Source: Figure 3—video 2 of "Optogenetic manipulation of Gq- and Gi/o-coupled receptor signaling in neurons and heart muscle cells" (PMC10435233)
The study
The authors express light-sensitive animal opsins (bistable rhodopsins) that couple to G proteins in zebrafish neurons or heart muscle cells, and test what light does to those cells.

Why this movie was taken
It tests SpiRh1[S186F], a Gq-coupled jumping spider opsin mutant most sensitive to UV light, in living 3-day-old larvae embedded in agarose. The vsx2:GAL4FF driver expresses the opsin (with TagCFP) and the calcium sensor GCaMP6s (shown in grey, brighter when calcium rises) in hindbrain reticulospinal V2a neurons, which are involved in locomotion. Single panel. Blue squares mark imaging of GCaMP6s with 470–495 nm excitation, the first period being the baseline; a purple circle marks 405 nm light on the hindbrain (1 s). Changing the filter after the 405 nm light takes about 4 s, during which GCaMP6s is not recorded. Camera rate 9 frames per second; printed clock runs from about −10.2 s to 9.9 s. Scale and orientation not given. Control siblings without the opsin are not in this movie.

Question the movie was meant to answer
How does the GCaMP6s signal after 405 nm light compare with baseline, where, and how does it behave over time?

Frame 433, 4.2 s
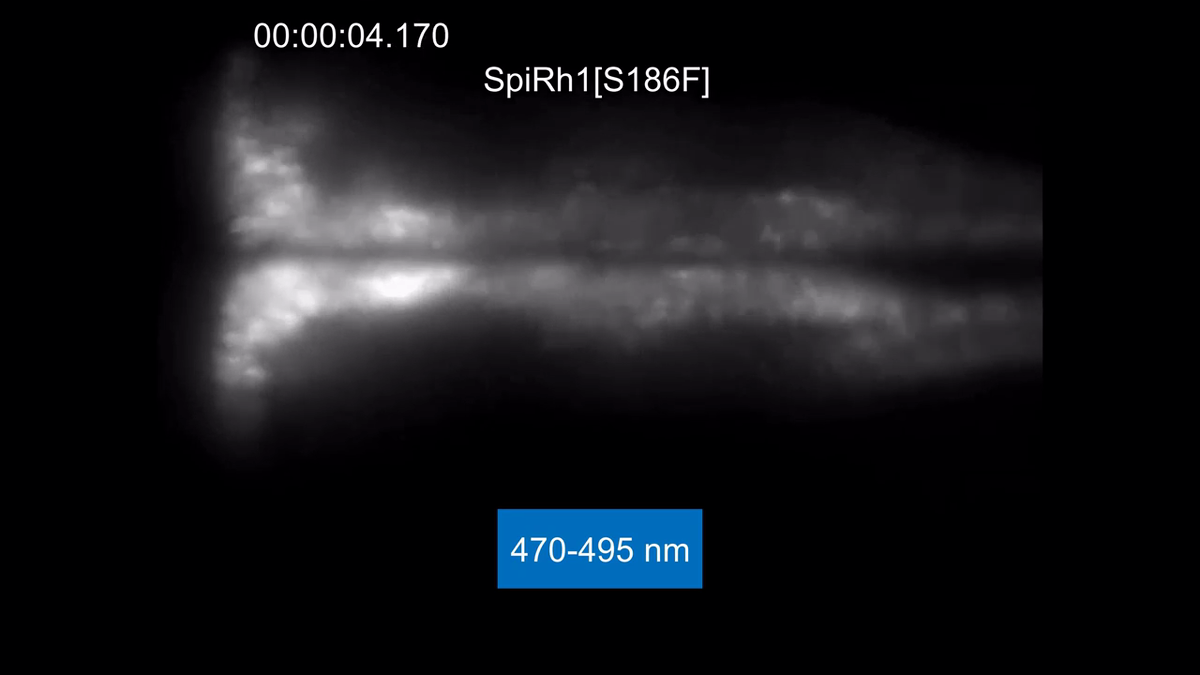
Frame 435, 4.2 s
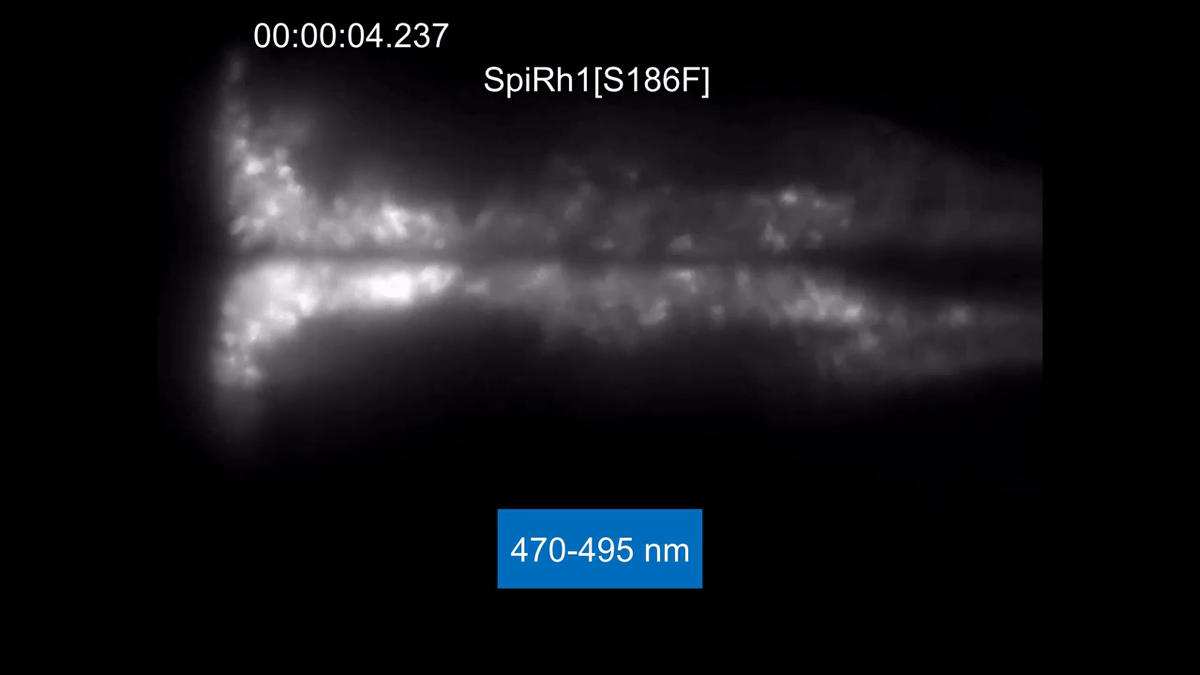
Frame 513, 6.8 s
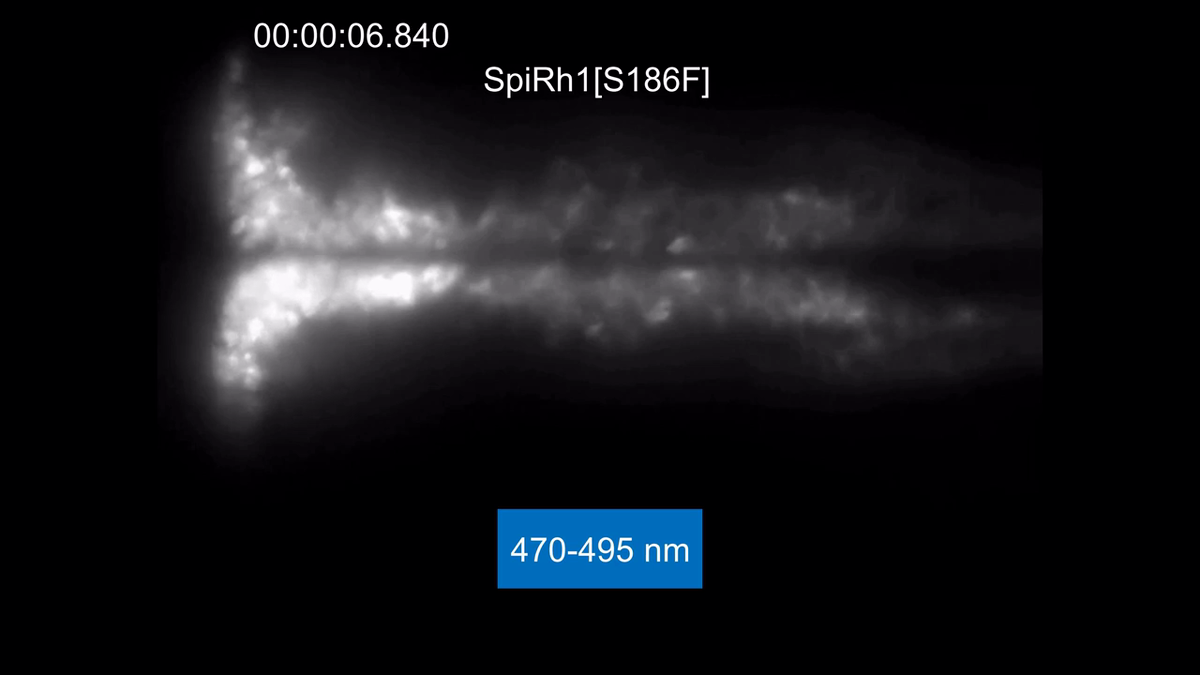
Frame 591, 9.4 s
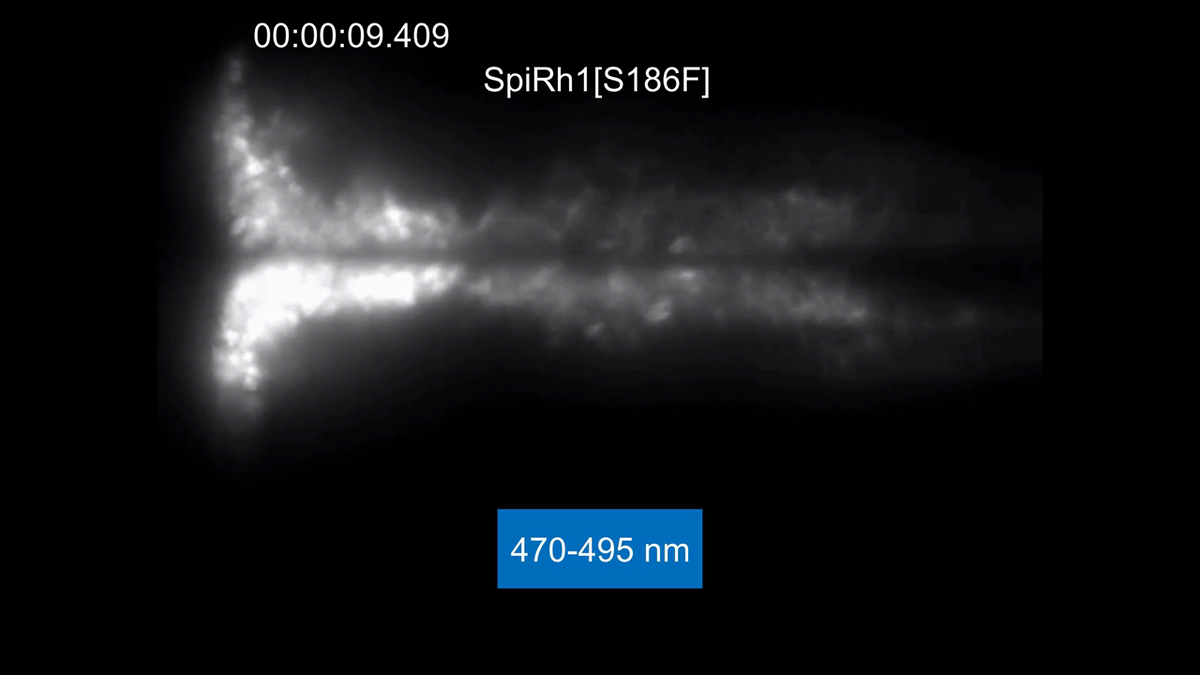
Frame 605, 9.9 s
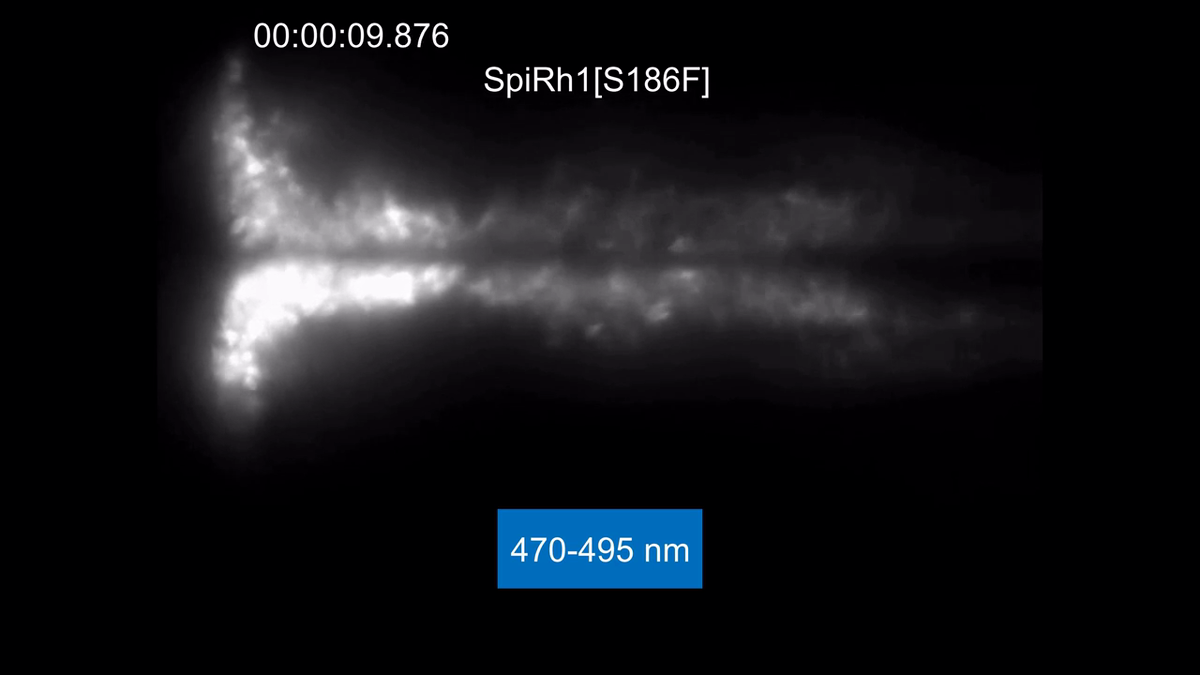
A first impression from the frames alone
Probable twitches stop while hindbrain V2a calcium is at its highest. Frames: abrupt tissue shifts occur near 0.1, 1.5 and 4.0-4.2 s. None is seen over the next 5.7 s, although GCaMP6s in the arms and the brighter-side cluster rises further and stays high. If hindbrain calcium simply reported V2a firing that drives swimming, the highest signal should go with continued movement. Inference: the late calcium may come largely from IP3-driven store release with little spiking, from depolarization block, or from firing that spinal circuits no longer follow. Slow GCaMP6s decay alone would not produce a continuing rise. The tail is out of view, so small movements could be missed, and three events in one larva are few.

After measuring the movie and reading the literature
Calcium rises at one end after twitching stops
In one fish larva with a light-switched Gq opsin in its hindbrain, the visible body jerked twice and then lay still for nearly six seconds; total calcium brightness peaked at the second jerk and then fell slightly, and only one (probably front) end of the labelled cells kept brightening.

The first reader saw movement stop while V2a calcium was at its highest, and asked whether calcium had come apart from firing. The firing question cannot be tested here: there is no voltage or nerve recording, no block of stores, and no view of the tail.

For the field as a whole the claim fails. Mean brightness peaks at the second jolt, 2.17 times baseline at 4.24 s, and slips to 2.01 by 10 s. Of 215 tiles, 152 fall after 4.4 s and 41 rise. What survives is local: at the left end 32 of 36 tiles keep rising, while 0 of 126 mid-body and caudal tiles do. The lower arm climbs from 1.9 to 2.8 times baseline and the most caudal strip drops from 3.5 to 1.5. Tiles share blurred light and come from one trial, so these are not counts of cells.

Two of the three reported jolts are real, at 1.43-1.63 s and 3.97-4.23 s, with shifts of several pixels and blur. The one at 0.1 s coincides with picture fade-in. After 4.4 s no coherent shift appears in 55 frame steps, by a measure that recovers injected 0.2 px shifts. The same measure gave false values up to 0.86 px during the baseline fade-in.

My reading is that swimming ended on schedule and most cells' calcium declined with it, while left-end, probably rostral, cells carried a slower opsin-driven signal. Calcium stepped up at both jolts, most strongly caudally. Two results count against a tidy version. Between the jolts, with no visible movement, calcium rose in 48 of 55 caudal tiles, so caudal signal does not simply mirror movement. And in the SpiRh1 movie no tile of 113 rises after movement ends, though that field is cropped at the left.

The stopping time is ordinary. The last jolt comes about 8.5 s after 405 nm onset, give or take a second. Reported latency plus duration averages 7.3 s, and the example swims in bouts to about 10.5 s. Figure 3G plots one averaged trace per trial to 10 s, so the paper partly contains the finding without pairing it with movement or splitting it by region.

Positional differences among zebrafish V2a cells are known: caudal medullary cells encode swim duration and some more rostral cells steer. What is left as new is opposite late calcium trends under Gq drive in one trial. Store release, firing in cells that do not drive swimming, and opsin reset by imaging light all remain possible. Measuring both ends separately in the authors' six S186F recordings would show whether the split is real.

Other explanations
Tests needed to choose among 1-4 (V2a voltage or ventral-root recording, PLC or ER block, tail video during imaging, imaging light off) cannot be run on these movies.
1. Store release with little spiking in left-end cells (~30%; a possible cellular cause within the best explanation). For: smooth rise without movement; Gq is expected to release ER calcium. Against: modest steps at jolts; no direct test.
2. Depolarisation block, or firing the cord ignores (~10%). Against: 0 of 126 mid-body and caudal tiles keep rising. Possible only at the left end.
3. Left-end V2a cells fire but serve steering or stopping (~20%). For: zebrafish r6-r7 V2a include steering cells; up to half of mouse V2a cells rise at arrest. Against: cells unidentified; they also rise during the movement period.
4. The 470-495 nm imaging light resets the bistable opsin and ends swimming (~20%, contributor). For: the paper discusses separate or overlapping on/off wavelengths for other opsins. Against: swimming also stops in Fig. 2D without the imaging filter.
5. Movement continued unseen (~15%). Against: both confirmed jolts moved and blurred the visible body.
6. Slow sensor decay: rejected as sole cause; it cannot give a continuing rise, and caudal signal decays in 1.7-2.7 s in the same field.
7. Global focus or display scaling: rejected as sole cause, since regions change in opposite directions; local depth shift after a jolt is not excluded.

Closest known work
Nearest: PMC10545542 (opened, passages and discussion): hindbrain V2a imaging in zebrafish; medial caudal-medulla cells encode forward-swim duration and frequency, r6-r7 clusters steer. Same: vsx2 driver, GCaMP, functional differences by position. Differs: spontaneous or MLR-evoked swimming, 4-7 dpf, no Gq opsin. Left as new: opposite late calcium trends at the two ends under Gq drive, in one trial. PMC10435233 (source, opened): calcium and movement shown separately, no regional split. PMC7821901 (opened, passages): mouse V2a cells, up to half excited at locomotor arrest; no Gq drive. PMC10435232 (opened, passages): companion paper; late swimming with cyclase tools; GCaMP passages found concern the heart. PMC6401594 (listing only): Xenopus hindbrain neurons turning swimming on and off.

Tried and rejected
First regions were misplaced by about 100 px (a check traces discarded) and redrawn over an image. First displacement scripts failed; rerun with injected-shift controls. The 0.1 s jolt was rejected as secure (fade-in); 6.23-6.43 s changes rejected as codec refresh. My earlier idea that caudal calcium simply follows visible movement was weakened by the rise between jolts. The extension to SpiRh1 failed. Searches for Gq calcium without firing, V2a stop cells and activity outlasting bouts found no report of this case.

